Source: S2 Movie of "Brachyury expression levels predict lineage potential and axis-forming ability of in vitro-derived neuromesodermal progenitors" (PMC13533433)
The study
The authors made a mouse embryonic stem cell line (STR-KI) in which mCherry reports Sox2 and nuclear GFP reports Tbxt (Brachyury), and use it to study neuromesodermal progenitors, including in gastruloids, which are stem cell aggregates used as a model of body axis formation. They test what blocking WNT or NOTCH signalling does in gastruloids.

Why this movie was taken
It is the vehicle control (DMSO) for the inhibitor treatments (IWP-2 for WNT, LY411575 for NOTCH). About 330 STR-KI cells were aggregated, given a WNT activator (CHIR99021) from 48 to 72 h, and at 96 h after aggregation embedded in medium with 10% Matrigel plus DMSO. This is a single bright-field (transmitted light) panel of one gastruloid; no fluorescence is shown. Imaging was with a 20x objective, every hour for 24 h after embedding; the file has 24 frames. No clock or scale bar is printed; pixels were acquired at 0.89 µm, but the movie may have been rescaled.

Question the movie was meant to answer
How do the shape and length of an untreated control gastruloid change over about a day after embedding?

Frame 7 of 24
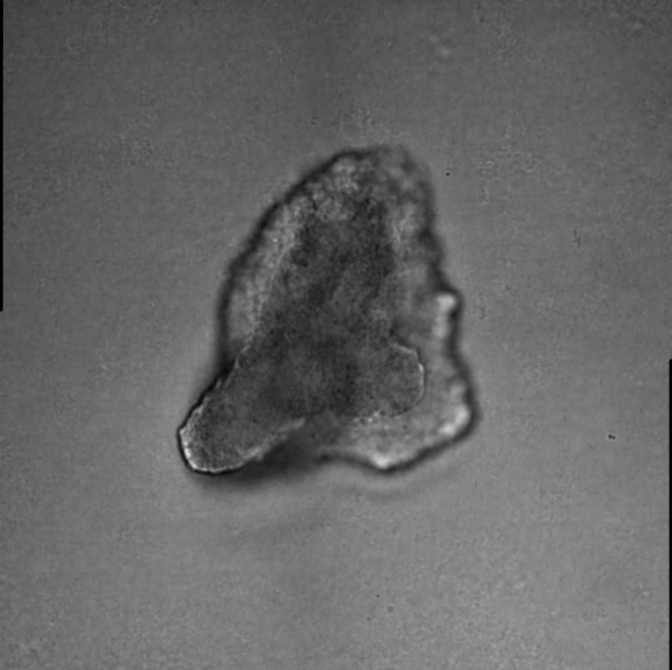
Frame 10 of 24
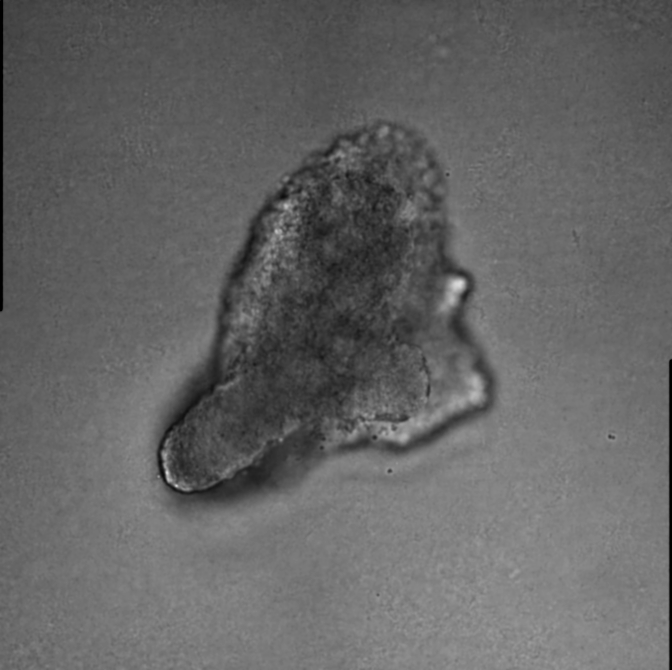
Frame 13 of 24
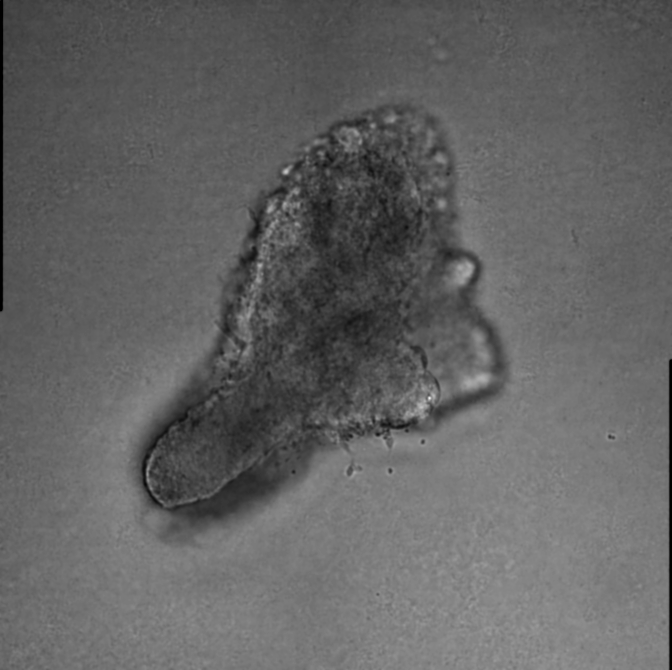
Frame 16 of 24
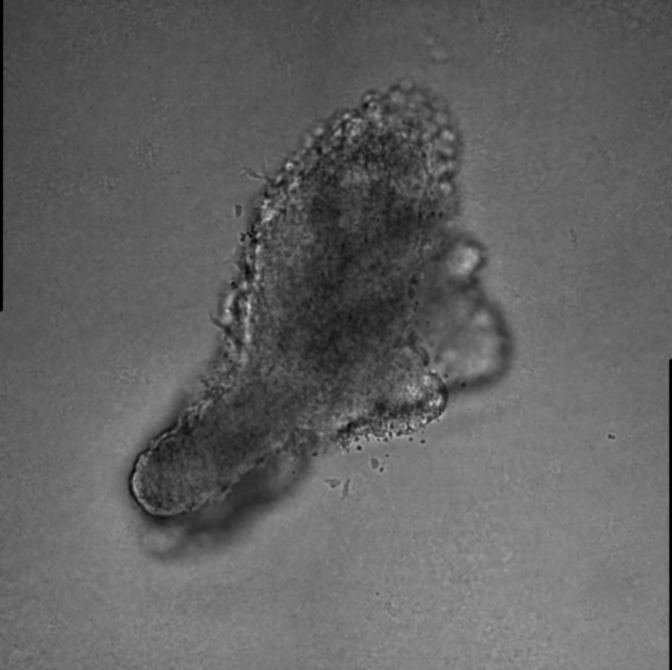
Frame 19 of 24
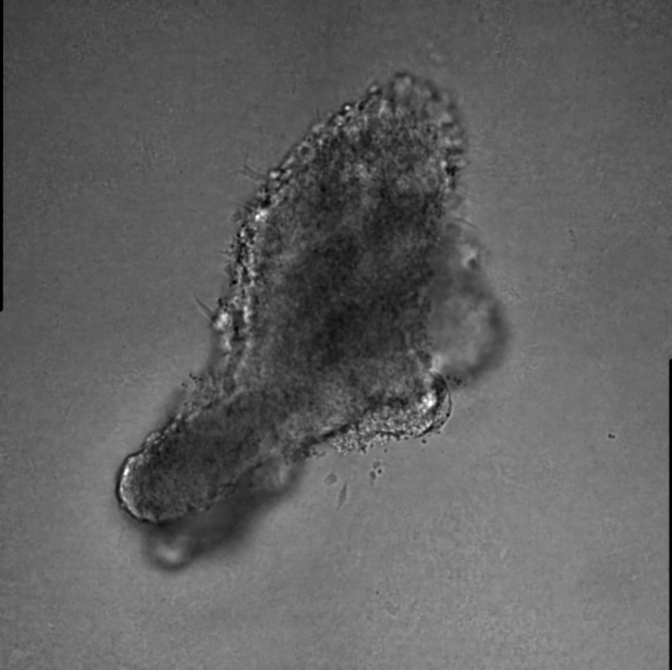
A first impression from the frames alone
Surface loosening may spread from the narrow end toward the finger. Seen: the margin does not roughen everywhere at once. The narrow end turns knobbly first (about frames 7 to 10), the upper and middle finger-side flank becomes granular and spiky next (about 10 to 14), and the flank beside the finger base roughens later (about 16 to 21). The finger tip is still smooth at frame 24. Established: gastruloids and embryos mature in an anterior-to-posterior order. Inference: epithelial-to-mesenchymal change or loss of a surface layer may sweep along the axis as a front, with the posterior tip protected. The notes describe fraying versus a smooth tip but not this order. Caution: the flank was out of focus early, so a drifting focal plane could mimic part of the order.

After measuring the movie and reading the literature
Body surface frays, but not as one wave
In this one control stem-cell aggregate the body surface frays while the growing tip stays fairly smooth, but a single wave from the narrow end to the tip was not found: fine fraying starts on the side of the body, another patch starts near the tip's base on the other side at about the same time, and much of the edge is out of focus early on.

The tests that would settle this were unavailable: bright-field z-stacks, replicate controls, and markers of adhesion or EMT. There is one control aggregate.

In it, the body surface frays while the finger tip keeps a thin outline to the end. The first reader saw a front moving from the narrow end toward the finger. Part of that order is real: fine texture on the upper flank reaches a fixed level at frames 10-11, the lower flank at 15, and the finger base at 17, not sustained.

The start point is not as described. By fine texture the narrow end reaches that level at frame 15, and for good only at 18, after the upper flank; half-rise times show no ordered progression. Its early knobs are blurred, so early coarse roughening there is not excluded. Nor is there a single front: between the finger and a second lobe the margin turns granular by frames 8-10, with protrusive cells outside it at frames 11-14. Paired fluorescence shows this lobe to be Tbxt-positive like the finger. A wave coming from the anterior should reach that place last. The same lobe also shows that Tbxt-high tissue is not simply protected.

Focus is a real problem. Early on the edge is a thick blurred band outside the fluorescent body and in a different plane from the sharp inner contour. It fades at the narrow end before mid-flank, which could create part of the order. Stage drift is not the cause.

The other two bright-field movies are drug-treated. By eye, flank clumps come first in both: frames 6-9 under IWP-2 and 6-7 under LY411575. My measurements do not confirm this. In S4 the tip sector crosses slightly before the flank, and in S6 the tip edge is already sharp at frame 1. The order is therefore unsettled there.

The best reading is patchy outgrowth of reporter-low body cells into Matrigel or onto the well floor; Methods state that gastruloids dropped to the bottom before the gel set. Cell type and cause are untested, and debris may contribute. Halos of migrating cells around gastruloids on matrix are already known (PMC13752376).

The paper passages read report axis length and reporter signal, not margin texture. Fig 4 was not supplied. The proposed wave should not be carried forward without z-stacks of replicate controls.

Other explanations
1. Axial EMT or surface-loss front from anterior to posterior (first reader): about 8%. For: in 1 of 1 control the upper flank roughens before the finger base. Against: the narrow end is not first in fine texture, a separate patch starts beside the two Tbxt-high lobes at frames 8-13, half-rise times are unordered, and viewing of the two treated movies shows another order, though not confirmed by measurement.
2. The order is mostly focus: about 40% that focus supplies most of it; overlaps with the best explanation. For: blurred dark rim, different planes, rim fading alongside texture. Against as a full account: new in-focus cells appear outside the outline and background sharpness is stable.
3. Loss of a smooth reporter-negative outer layer or vesicle: about 10%. For: a translucent rim and bulge lie outside the fluorescence in S2/S3, with a similar bulge in S4. Against: a fluorescence stack that captures mainly the lower body gives the same mismatch; the bulge persists out of focus.
4. Cell death and debris: about 12%. For: small dark round grains accumulate in 3 of 3 bright-field movies. Against: some outlying cells are spindly and protrusive. No viability marker.

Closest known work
PMC13752376 (opened), the nearest: gastruloids on matrix substrates show variable halos of individually migrating cells beside elongating poles; 10% Matrigel tested; adhesion to fibronectin/collagens depends on CHIR. Same: cell emigration on matrix contact beside an elongating pole. Differs: plated on coated surfaces; passages read give no order along the margin. Left as new: only the hour-by-hour place of fraying in one embedded control, which is confounded by focus.
PMC9033300 (opened): gradual E-cadherin fragmentation in gastruloids, with E-cadherin cells gathering at the tip. Same: regional loss of epithelial contacts. Differs: 73-92 h, internal, and not a surface front.
PMC7562945 (opened): caudal neural progenitors are more adhesive than rostral ones, under WNT/RA control. Same: posterior cohesion. Differs: neural progenitors, not a gastruloid margin.
Mayran 2025 on gastruloid cadherins was known only from a reference list; a search did not find it.

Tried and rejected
Simple local-variance segmentation lost the body in late frames and was replaced. In the twenty-sector map of S2, sectors near the finger and second lobe slid as the outline and shadow changed, so only the finger-side flank and a fixed inter-lobe window were used. In S4 and S6 texture and grainy-area measures have a high baseline because those edges start in focus; they did not confirm the flank-first order seen by eye. Spot counts in S7 start at 8, before fraying, and were not used. Dropped from my first report: that the Tbxt-high pole is spared in 3 of 3 gastruloids, because the Tbxt-high second lobe of S2 frays and the S4 and S6 poles are not clearly smooth.

